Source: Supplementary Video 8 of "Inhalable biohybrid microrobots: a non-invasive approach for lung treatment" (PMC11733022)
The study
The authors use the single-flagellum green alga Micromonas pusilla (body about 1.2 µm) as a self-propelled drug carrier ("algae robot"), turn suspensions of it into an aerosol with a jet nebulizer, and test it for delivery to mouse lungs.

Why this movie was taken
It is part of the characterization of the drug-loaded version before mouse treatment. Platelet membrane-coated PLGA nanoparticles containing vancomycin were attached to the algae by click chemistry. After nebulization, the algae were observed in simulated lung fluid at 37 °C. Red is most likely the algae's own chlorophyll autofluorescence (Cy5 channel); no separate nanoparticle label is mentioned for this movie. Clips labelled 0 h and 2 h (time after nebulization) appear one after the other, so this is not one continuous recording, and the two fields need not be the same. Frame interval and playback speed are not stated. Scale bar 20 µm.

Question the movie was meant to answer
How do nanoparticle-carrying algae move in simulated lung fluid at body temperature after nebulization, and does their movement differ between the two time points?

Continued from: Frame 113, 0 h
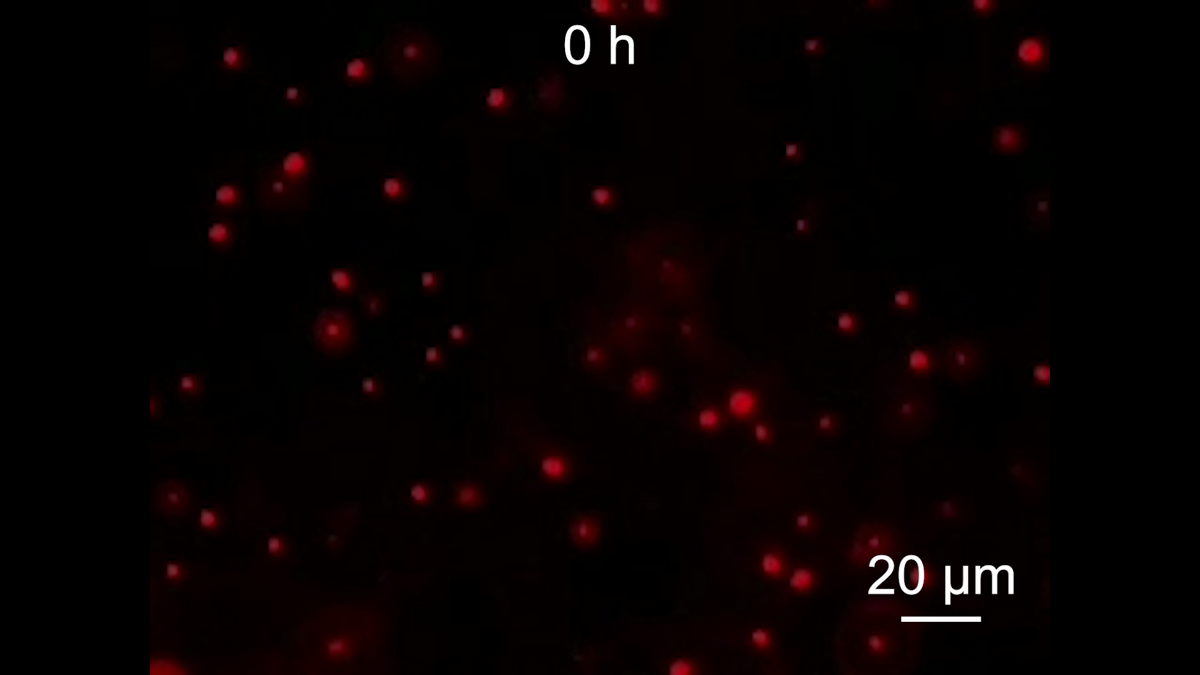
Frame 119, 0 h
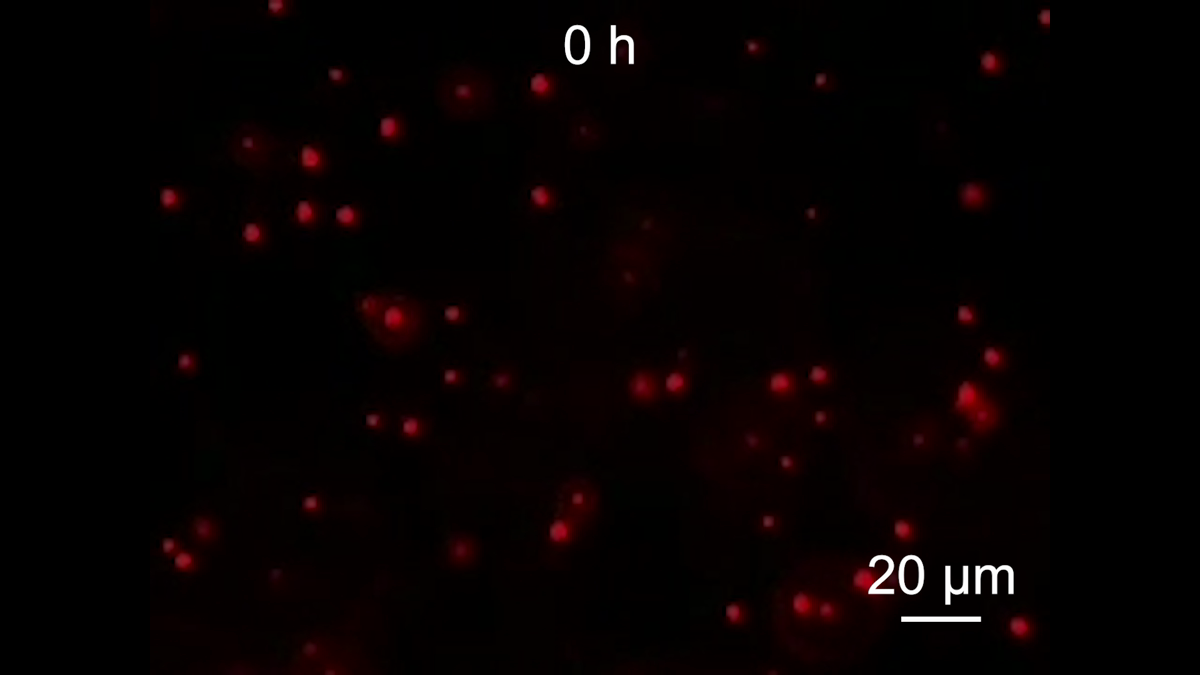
The algae swim past neighbours that barely move, so their travel comes from their own flagella rather than from fluid carrying everything along. A haloed cell covers about 15 µm and passes over or under a dim cell that shifts only about 1 µm and reappears behind it. Elsewhere a hazy cell moves about 1 µm while a cell nearby advances about 12 µm toward it. The slow cells could be inactive, stuck or swimming mainly in depth.

Encounters still release: a bright cell and a ringed neighbour close from about 18 µm, overlap, then emerge on changed sides about 9 µm apart. One spot also divides into two cells that finish about 10 µm apart. A new meeting remains open, where a bright cell and a haloed one converge and a dim cell joins them.

The largest bright spot shrinks steadily while travelling nearly 11 µm, and no second cell splits off, so it is probably one defocused cell nearing focus rather than a cluster.

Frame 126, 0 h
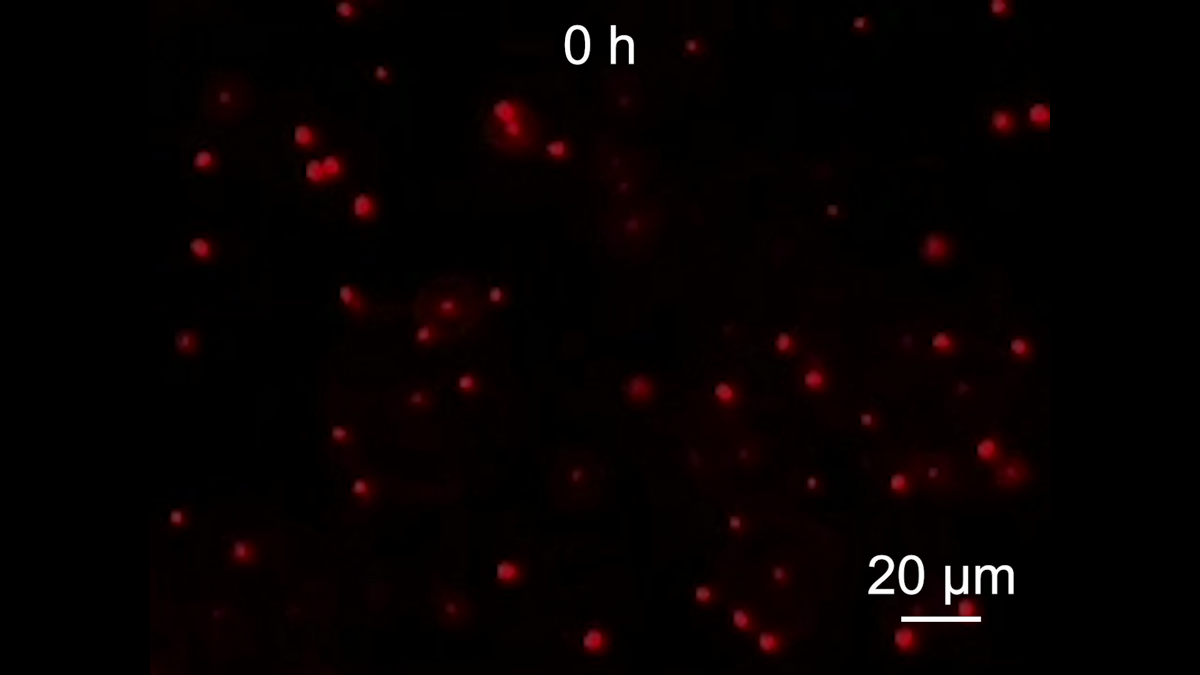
The algae resolve the meeting left open: the bright and haloed cells part and finish about 25 µm apart. The haloed cell advances about 13 µm as its ring widens, probably swimming out of focus, while the bright cell now overlaps the dim one.

Elsewhere, three cells converge from separate positions and line up. One then leaves, ending about 10 µm away; the other two still touch in projection. A fourth passes this group on a steady course of about 20 µm, as continuous flagellar beating would produce.

One pair is a better candidate for loose association: a bright cell and a hazy neighbour travel about 15 µm in parallel, their gap widening only from about 6 to 8 µm. Two cells nearby cross in opposite directions, making a broad current unlikely, but shared local flow or similar headings remain possible.

The nearly stationary hazy cell shifts only 1–2 µm while the cell beside it leaves by about 13 µm, so it is probably inactive, stuck or swimming in depth.

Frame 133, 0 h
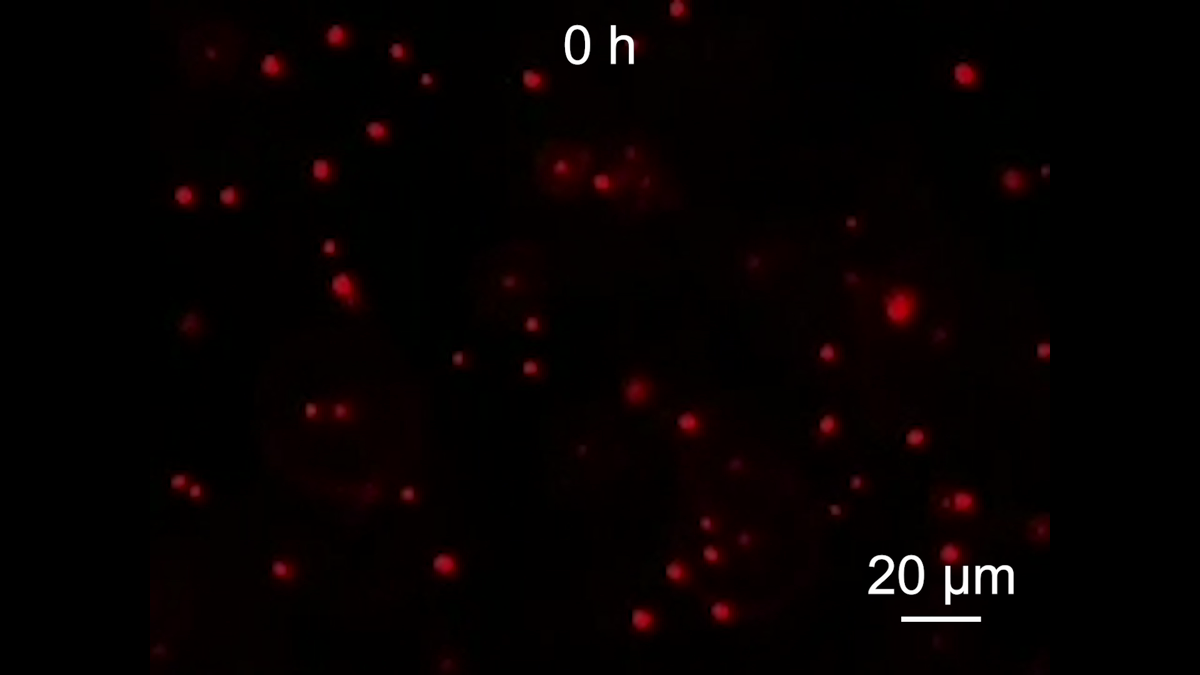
The algae now undo the best candidate for loose association: the bright cell and hazy neighbour I had followed in parallel both keep swimming about 15–16 µm, but diverge from about 8 to 20 µm apart. Similar headings or shared local flow therefore explain their earlier company better than a lasting tether.

The touching pair left from the three-cell line also parts, ending about 17 µm away. One member advances nearly 15 µm. The other ends within about 1–2 µm of its start, but it is not idle: since the clip began it has gone round clockwise on tiny loops only about 4 µm wide, so its motor works while something, perhaps a partial tether or close contact with a surface, keeps it from progressing. The bright cell that overlapped a haloed one separates to about 23 µm too.

Elsewhere, one overlapped spot resolves into a small cell that swims off and a dim one that lags, and a bright cell covering about 20 µm passes the first and now overlaps the second. Another meeting is open: a large hazy cell and a smaller one close head-on from about 24 µm and merge in projection. The central hazy cell stays put, still probably inactive, stuck or swimming in depth.

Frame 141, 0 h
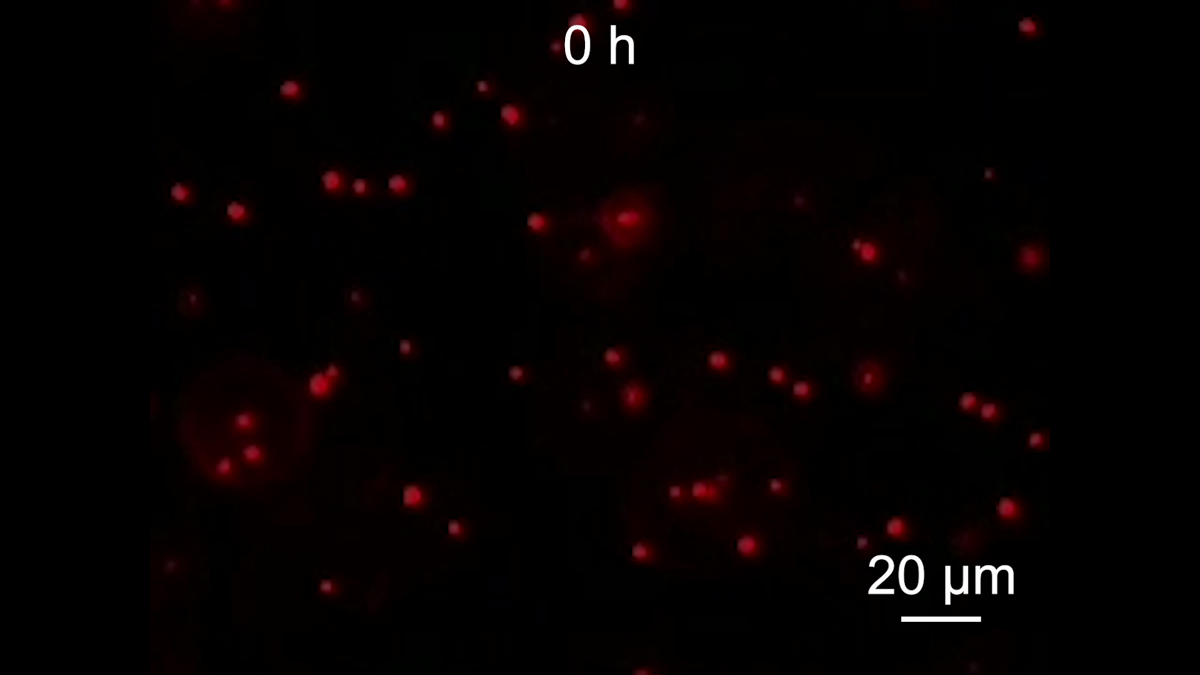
The algae resolve the head-on meeting left open: the large hazy cell and its smaller partner separate to about 31 µm, each keeping its course. The large signal opens into a point inside a ring as it travels about 19 µm, so it is one cell leaving focus, enlarged earlier by overlap, not a cluster. Two bright cells nearby touch and then part to about 28 µm, and the dim cell left behind earlier is freed as its bright partner swims on about 25 µm. These paths are longer only because more time passes between the views: the advance per step is unchanged, so beating has not sped up. About half of the swimmers visibly bend their paths in this interval, again almost all clockwise.

One alga's very wide ring follows it for about 24 µm, tightening and brightening as it probably approaches focus. Two other cells now inside that ring only appear enclosed; they travelled about 14 µm together while their gap grew from about 5 to 8 µm, so loose association or shared flow stays possible. The central hazy cell shifts only about 2 µm while a neighbour leaves by about 17 µm, again pointing to self-propulsion.

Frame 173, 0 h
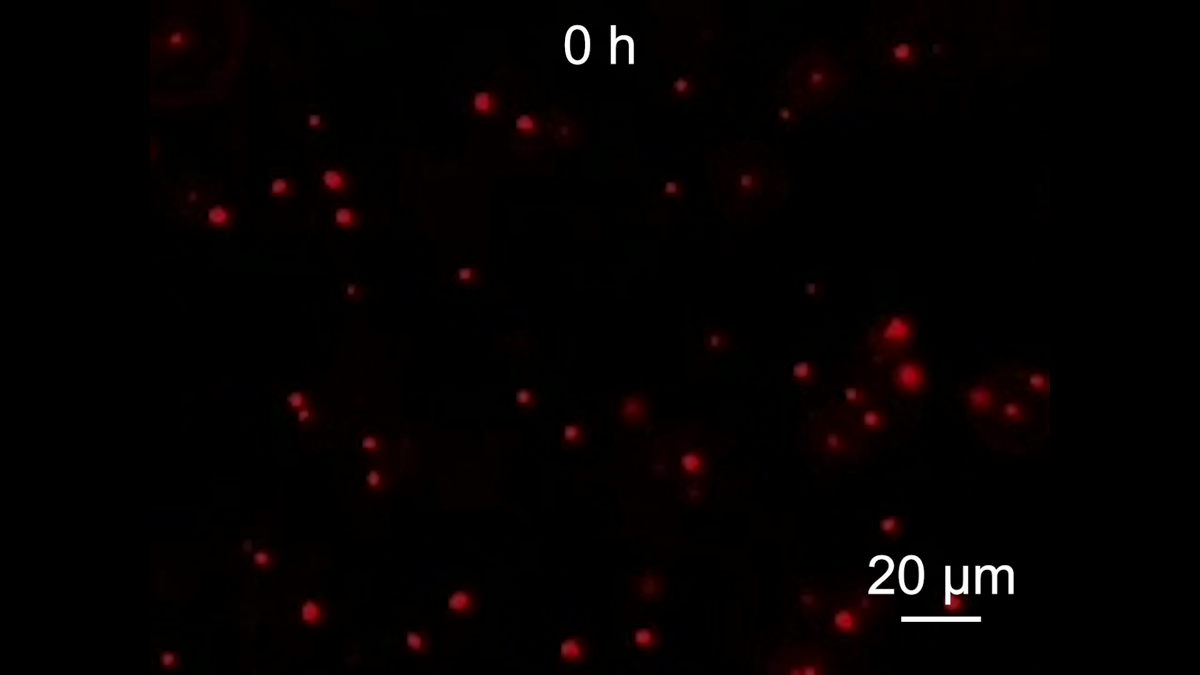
The algae hold thrust over longer paths, and this longer interval shows what the short ones only hinted at: most of them are circling. Of 27 swimmers followed throughout, 21 turn clockwise in this view and only two the other way, and at least six close nearly a full loop or more; one swims about 64 µm and ends about 5 µm from its start. Thermal rotation or random cargo drag should give both senses, so a handed motor, probably working beside a surface, explains this better. In bacteria, a rotating propeller near a solid wall makes cells circle with one handedness (PMC4438609). Unloaded algae in another movie of this study, at 22 °C, turn the same way, so neither nanoparticles nor body heat is needed.

Not all cells circle: one haloed cell runs about 75 µm almost straight. Across the 0 h clip, the cells whose focus changes most turn least, as expected for swimmers away from a wall. One bright cell follows an arc of about 60 µm while its former partner covers only about 20 µm, so that meeting left no bond.

The tight circler travels about 22 µm yet ends within 1 µm of its start. The central hazy cell shifts about 3 µm and a dim cell stays within about 2 µm, probably inactive or attached.

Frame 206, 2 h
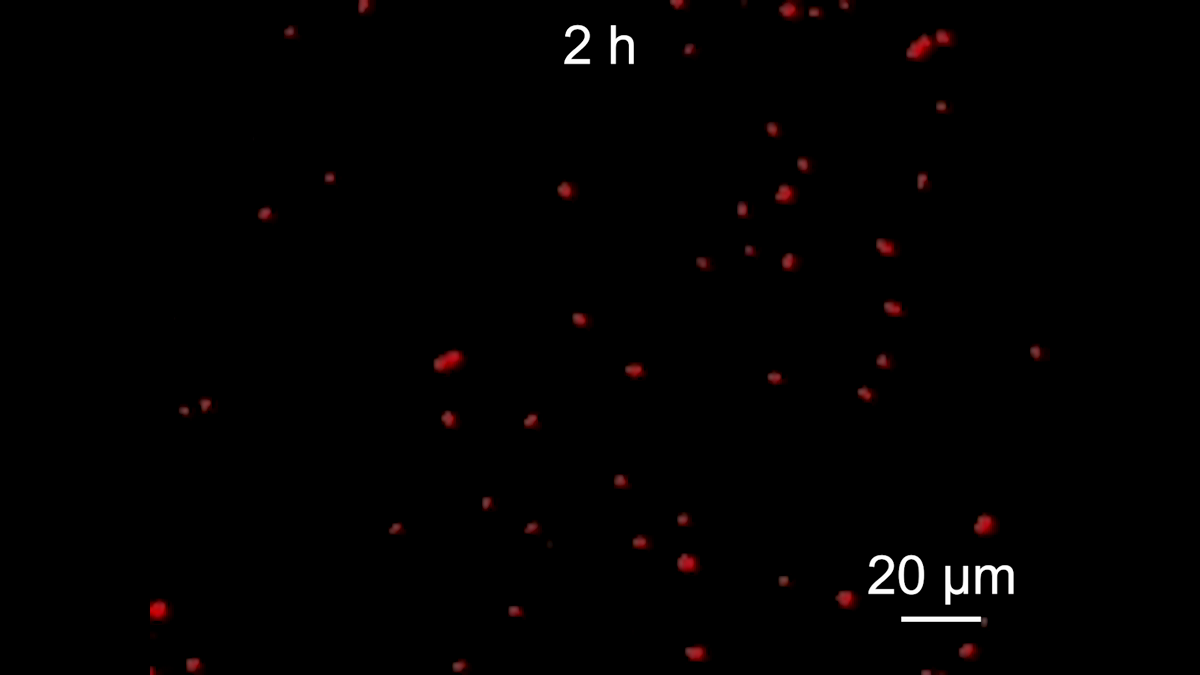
The algae are still circling as the 0 h clip ends: most cells that can be followed turn clockwise, some through a whole loop, while one haloed cell advances about 21 µm in steady steps as its ring collapses into a compact disc, probably approaching focus. The central hazy cell shifts only about 3 µm, again suggesting inactivity or attachment. Cells in focus are as bright as when the clip began, so imaging has not visibly bleached them.

Two hours after nebulization the algae still hold chlorophyll fluorescence and remain mostly separate, so lung fluid at 37 °C has not bleached, lysed or massively clumped the population sampled here. The 2 h recording cannot be matched cell by cell to the first. Its spots lack wide halos, so these cells may lie nearer one plane, having settled or in a thinner layer, though different focus or contrast settings could hide halos too. Two elongated spots, about 7 µm long, exceed one 1.2 µm body and could be touching or overlapping cells, or one cell blurred by movement. Pigment can outlast motility, so whether they still swim awaits displacement in later frames.

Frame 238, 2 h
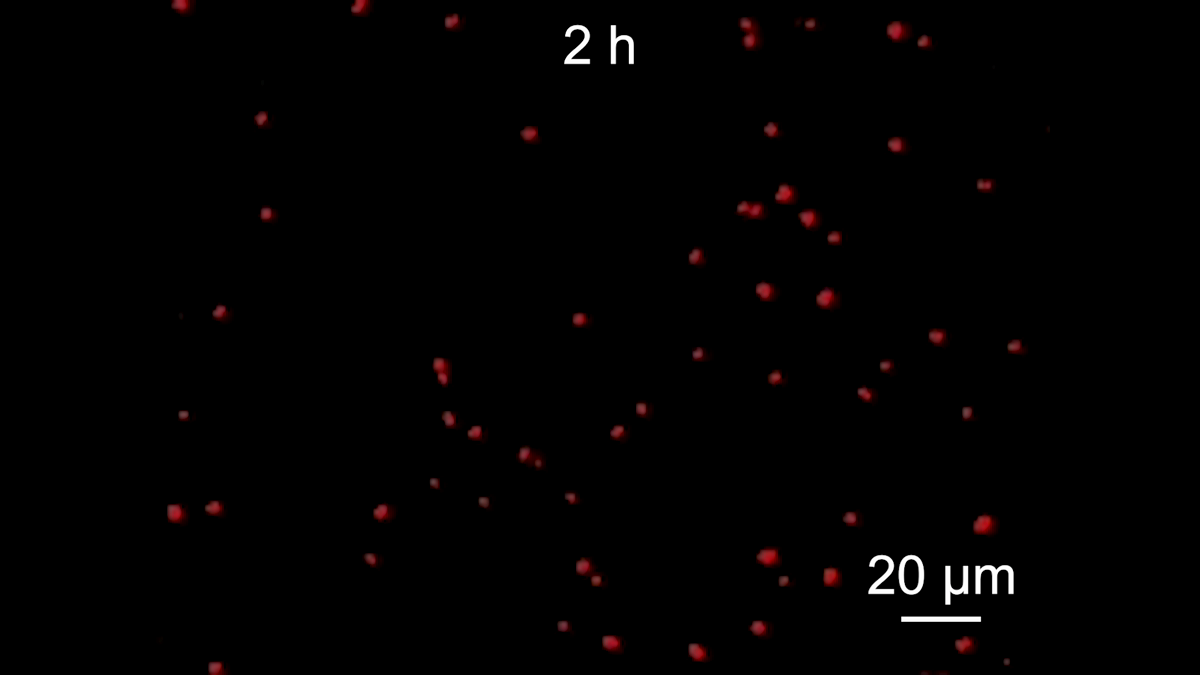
The algae still swim two hours after nebulization, and they circle with the same clockwise sense as at 0 h, now almost without exception. One sweeps roughly three quarters of a loop over about 40 µm; others curve on broader arcs, one about 70 µm long. Their separate centres, with stationary cells between them, rule out one shared vortex. Turning is somewhat tighter than at 0 h, with a typical loop radius near 14 µm rather than about 20 µm.

Shared turning is what swimming beside a surface would produce: in bacteria, the spinning propeller and counter-rotating body drag against the wall and turn the cell (PMC4438609). It could fit here because earlier work showed *Micromonas* rotating the central microtubules that extend into its flagellum's hair-like tip. Sparse halos also suggest one plane.

The clearest difference from 0 h is that about fifteen cells stay in place, against only one or two in a comparable stretch before, though a surface-focused field could explain it. They are not all inactive: one turns about three times on the spot and another about one and a half times, both clockwise, as cells tethered with a running motor would. One elongated spot was two cells: one stays, the other leaves. A small double spot swims as a unit, so a few pairs may be joined.

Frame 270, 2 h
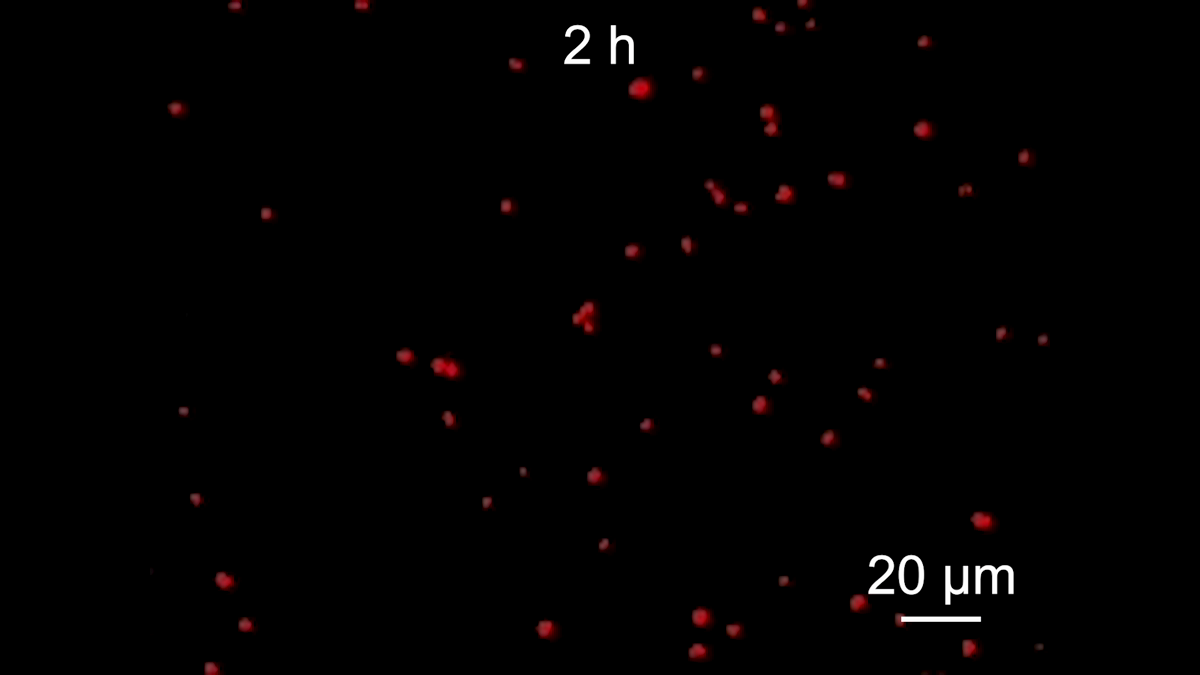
The algae keep swimming, and every clear turn is still clockwise in this view, whichever way they head. Two neighbours set off side by side and turn through more than a right angle, one covering about 27 µm and the other about 50 µm. A third turns the opposite way in space but with the same handedness, over about 49 µm. Random cargo placement should give both senses, so a chiral motor near a surface remains the better guess. Nearly even steps imply steady thrust, while differing arc widths may reflect motor speed, cargo drag or distance from the wall.

About fifteen cells still stay in place. Two of them keep rotating clockwise on the spot, one about three times, so these are probably tethered with a running flagellum; the rest could be firmly attached or inactive. They do not trap passers-by: one cell arcs past a bright stationary one and ends about 13 µm beyond. The double spot keeps its two lobes about 2 µm apart while swimming a complete loop, which suggests a joined or dividing pair rather than a chance overlap. Two others have just gathered against another stationary cell, and whether they will leave is open.

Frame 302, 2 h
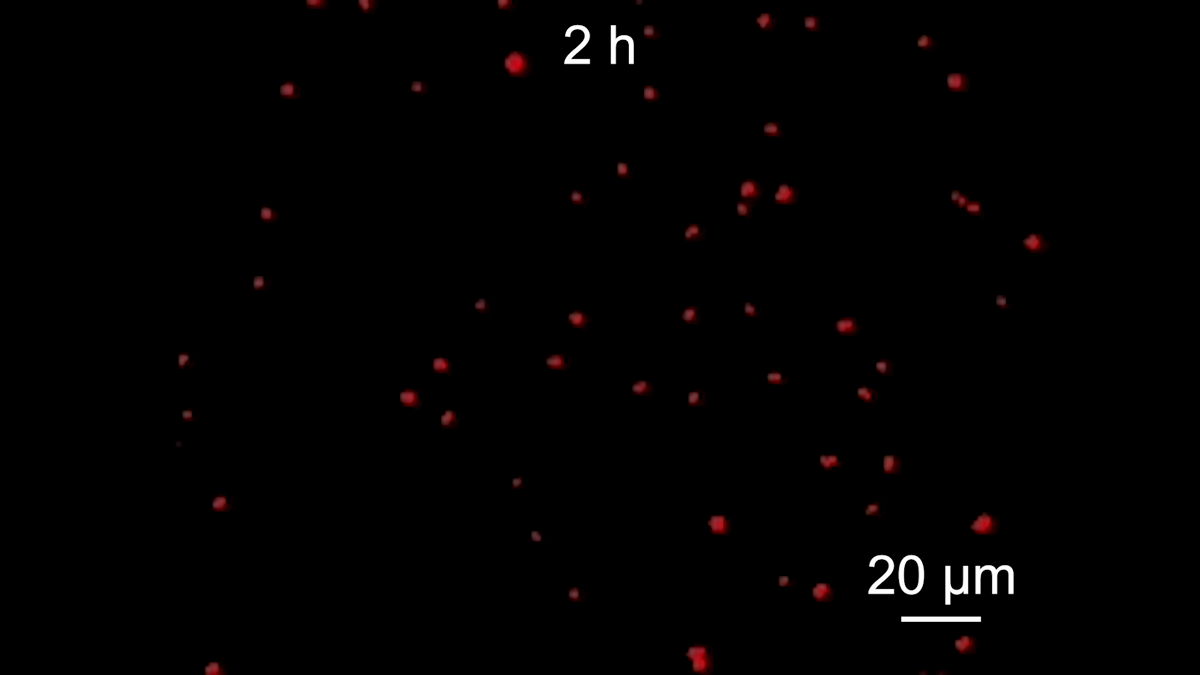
The algae keep their thrust at 2 h, but looping converts much of it into local circling rather than spread. One cell follows about two thirds of a loop, swimming roughly 50 µm yet ending only about 10 µm from its start; another turns through more than a half-circle over about 39 µm and ends about 15 µm away. All the paths I could follow clearly are again clockwise, supporting a chiral motor near a surface. If so, such circling would probably hold cells near a wall, slowing dispersal but prolonging contact.

The double spot again swims a whole loop of about 42 µm with its two lobes together, returning to within about 3 µm of its start, so this pair has stayed joined since the 2 h clip began. The brightest spot turns as one unit over about 60 µm, so it is either one strongly fluorescent cell or a tightly joined pair. It brushes a smaller cell curving the same way, and they finish about 37 µm apart.

The two cells gathered against a stationary one both leave, so that meeting was not capture. About fifteen cells remain in place, two still rotating on the spot; a swimmer has just reached another of them, outcome open.

